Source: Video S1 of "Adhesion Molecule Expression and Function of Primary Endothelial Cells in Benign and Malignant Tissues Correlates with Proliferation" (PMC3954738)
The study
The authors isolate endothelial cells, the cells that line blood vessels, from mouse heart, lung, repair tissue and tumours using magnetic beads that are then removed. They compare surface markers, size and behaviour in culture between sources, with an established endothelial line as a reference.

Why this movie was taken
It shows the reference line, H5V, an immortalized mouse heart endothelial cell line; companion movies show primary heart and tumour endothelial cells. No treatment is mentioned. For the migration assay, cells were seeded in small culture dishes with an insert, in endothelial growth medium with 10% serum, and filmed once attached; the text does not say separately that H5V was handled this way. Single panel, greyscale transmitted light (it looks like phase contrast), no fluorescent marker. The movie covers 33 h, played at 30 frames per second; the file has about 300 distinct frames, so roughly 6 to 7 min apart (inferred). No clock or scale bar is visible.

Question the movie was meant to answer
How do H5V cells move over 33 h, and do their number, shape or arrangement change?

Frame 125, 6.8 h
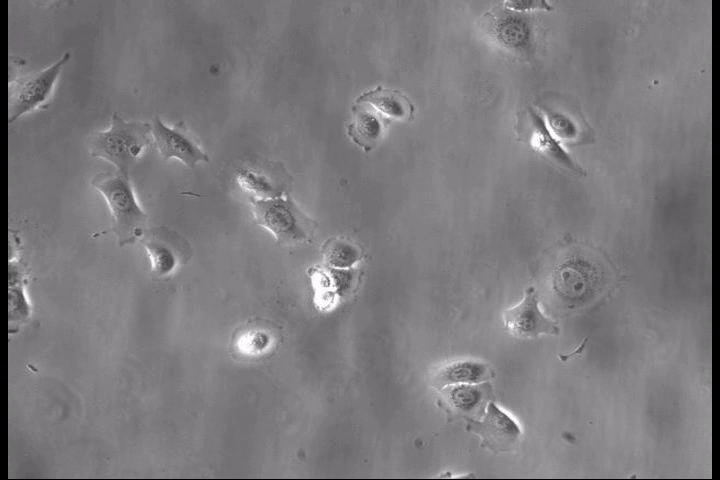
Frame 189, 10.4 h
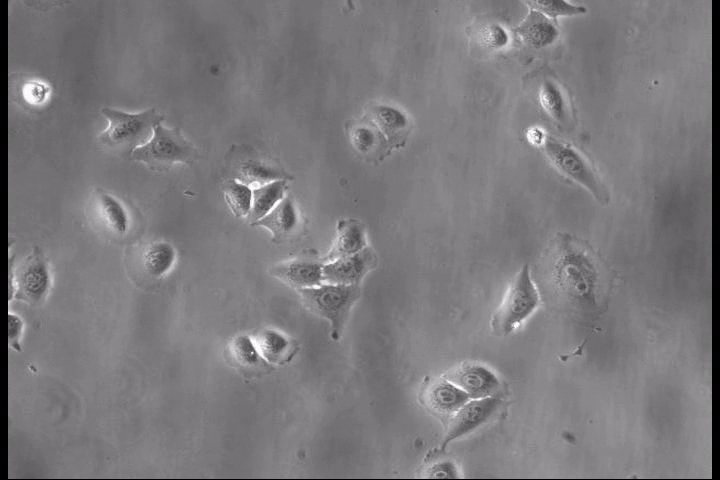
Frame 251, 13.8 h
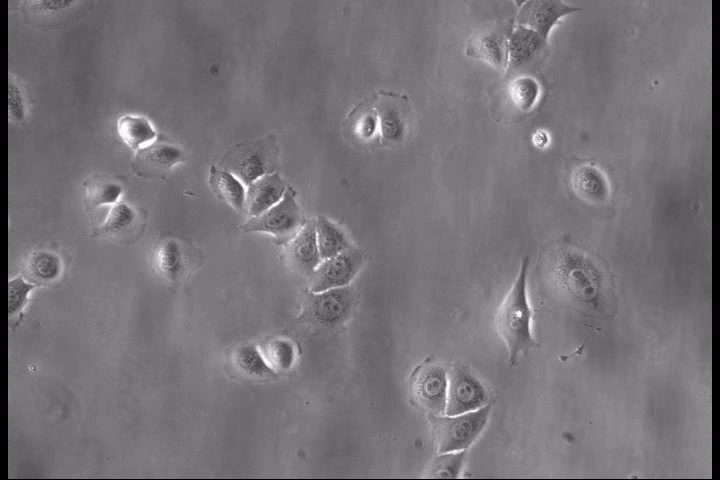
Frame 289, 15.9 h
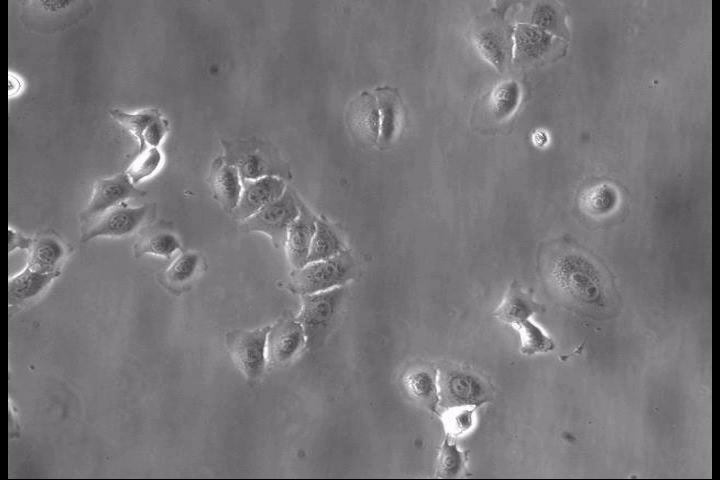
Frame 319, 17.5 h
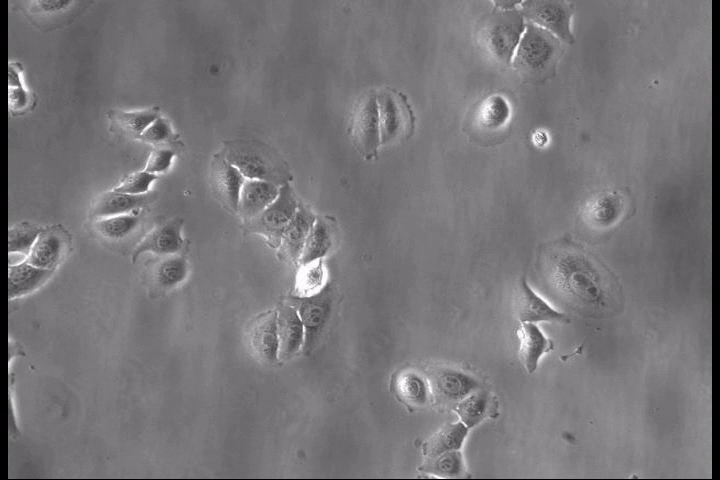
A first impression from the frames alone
Sister pairs in one chain divide close together, but different pairs take about 12 to 16.5 h. My positional tracing through the contact sheets suggests that four mothers divided at about 5.6, 6.6, 7.5 and 8.1 h. Their daughter pairs cleaved at about 17.7 and 18.8 h, 20.1 and 21.0 h, 19.5 and 19.9 h, and 24.5 and 24.8 h. Sisters therefore differ by roughly 0.3 to 1.1 h, while cycle length ranges from about 12 to 16.5 h between pairs in the same connected island. The last two mothers touched and divided only about 0.6 h apart, yet their daughter pairs divide almost 5 h apart. The enclosed pair divides first and the free-edge pair last, the reverse of a simple crowding brake. The notes treat the run of neighbouring mitoses as chance or shared ancestry; this pattern points to a timer set in the mother or at birth. Sister correlation is known in other cell types. The unusual part is the large difference between adjacent pairs in a shared environment. Sister assignment is inference from position, and the sample is only four pairs.

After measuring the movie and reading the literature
Sister endothelial cells keep similar division schedules
In one movie of a mouse endothelial line, two cells born from the same division usually divide again within two hours of each other (9 of 10 pairs), even where a touching family runs about four hours slower; this matches a sister-cell pattern known in many cell types.

When one cell becomes two, do the daughters keep the same schedule, and does contact with neighbours override it? First, what could not be tested: the movie has no size or cell-cycle marker, so a timer set in the mother or at birth remains inference, and the companion movies gave no complete cycle in sampled frames.

The observation itself holds. The four mothers divide at f101, f121, f135 and f147, and their eight daughters can be followed by their contact boundaries. Sister gaps are 0.3-0.9 h; cycles run from 12.1 to 16.5 h. The striking comparison is between families c and d: mothers 0.66 h apart, daughters touching, cycles about 4.1 h apart. Hours depend on the stated 33 h.

The four pairs flatter the effect. Five further completed pairs show no significant similarity on their own (ICC 0.17), removing d from the nine leaves p=0.11, and a tenth pair is discordant by at least 4.7 h. Overall, 9 of 10 pairs fall within 2 h; nine completed pairs give p=0.012-0.017 and ten by rank p=0.010. The most relevant test shuffles partners only inside the connected island, so surroundings are shared: sisters are still closer than random (p=0.003, five pairs; p=0.029 without d).

The claim of large differences between neighbours is narrower. Of 9 touching non-sister cell pairs, 4 differ by more than any completed sister pair, but these come from two family contacts, c-d and i-j; the other five differ by 1-2 h and are not clearly looser than sisters (p=0.06). In the next generation sisters agreed in 11 of 11 pairs on dividing by 13 h, yet shuffling within cousin groups gives p=0.33: whole families behave alike, which ancestry or place could explain.

The best reading is inherited state shared by sisters, with some contribution from shared surroundings. The suggested reverse crowding order is unsupported: the chain is about one cell wide.

The source paper says only that H5V divides while primary cells do not detectably do so; Figures 1, 5, 7 and 8 contain no lineage or timing data. Sister similarity is established across many cell types, timing patterns do not identify a mechanism, and lineage prevailing over neighbourhood is known for divide-or-stop decisions in gut organoids. What is left as new is the endothelial case, in one field of one movie: real, but ordinary.

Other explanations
1. Shared local environment (contact, free edge), about 20% as main cause and a likely contributor. For: 5 of 9 touching non-sister cell pairs differ by 2 h or less, overlapping sisters (p=0.06 once c-d and i-j are removed); cousins born together behave alike. Against: 4 of 9 touching pairs differ by 3.8-12.8 h, but from only two family contacts; sisters still pair better than random inside the island (p=0.003, n=5).
2. Chance in few pairs, about 10%. For: ICC 0.45, p=0.11 without d; five new pairs alone p=0.35. Against: p=0.012-0.017 for nine pairs, p=0.010 by rank with i.
3. Tracking error, under 5% for first-generation pairs: the four upper cells never exchange places and the lower clone's rearrangement is resolved. Second-generation assignments inside the island, especially the a2 daughters, are less certain.
4. Simple crowding brake: not tested. Its claimed reversal is not shown either; the chain is about one cell wide, so 'enclosed' cells also have free edge, and isolated pair k is mid-range (14.2/15.0 h). No edge fraction was measured.
5. Playback artefact: a wrong time base would scale all cycles alike and leave the ranking unchanged.

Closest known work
Nearest: PMC7018508 (Kuchen 2020, opened in passages). It states that cycle lengths are similar in sister cells across many cell types, possibly through inherited regulators, with fast-fading ancestral correlation, and checks censoring and spatial bias. Same: sister correlation with differences between lineages. Differs: cancer and mouse embryonic stem cells, deep trees, large samples.
PMC9822260 (opened in passages): interdivision-time correlations including mouse embryonic fibroblasts; one pattern generally admits many mechanisms, so timing alone cannot identify a timer.
PMC9708068 (opened in passages): gut organoid sisters agree on dividing or stopping even when only one touches the signalling neighbour. Same logic (lineage over neighbourhood); differs in tissue and in scoring divide/stop, not hours.
PMC13473582 (opened in passages): stromal colonies; positive sister correlations reported since the 1950s.
PMC7736809 (search opening only, not opened): review placing the main control of daughter S-phase entry in the mother's cycle.
Left as new: only the H5V/endothelial case and the touching-family comparison (two discordant contacts). No endothelial or H5V sister-timing paper was found, in PMC titles and abstracts only.

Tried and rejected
Pooling both generations (14 pairs, ICC 0.81, p about 0.0002) was rejected: late-born cells can only complete short cycles before the movie ends, which inflates the correlation. The replacement 13 h score gave 11 of 11 agreement, but shuffling within cousin groups gave p=0.33, so it is no longer offered as sister evidence. A permutation with pair i set at its censoring limit (p=0.0007) was rejected because its true gap is at least that large; the rank version is used. The 9 touching cell pairs against sisters (p=0.005) are not used as proof because they share cells and two contacts drive the result. Birth time against cycle length: r=0.26. 'Enclosed first, edge last' is not accepted as a rule. Separated sisters looked less similar (h, j), but g and i break the pattern. A complex-looking division of g1 (f260) and a mitosis near the lower edge lasting about 65-70 frames were seen and not pursued.

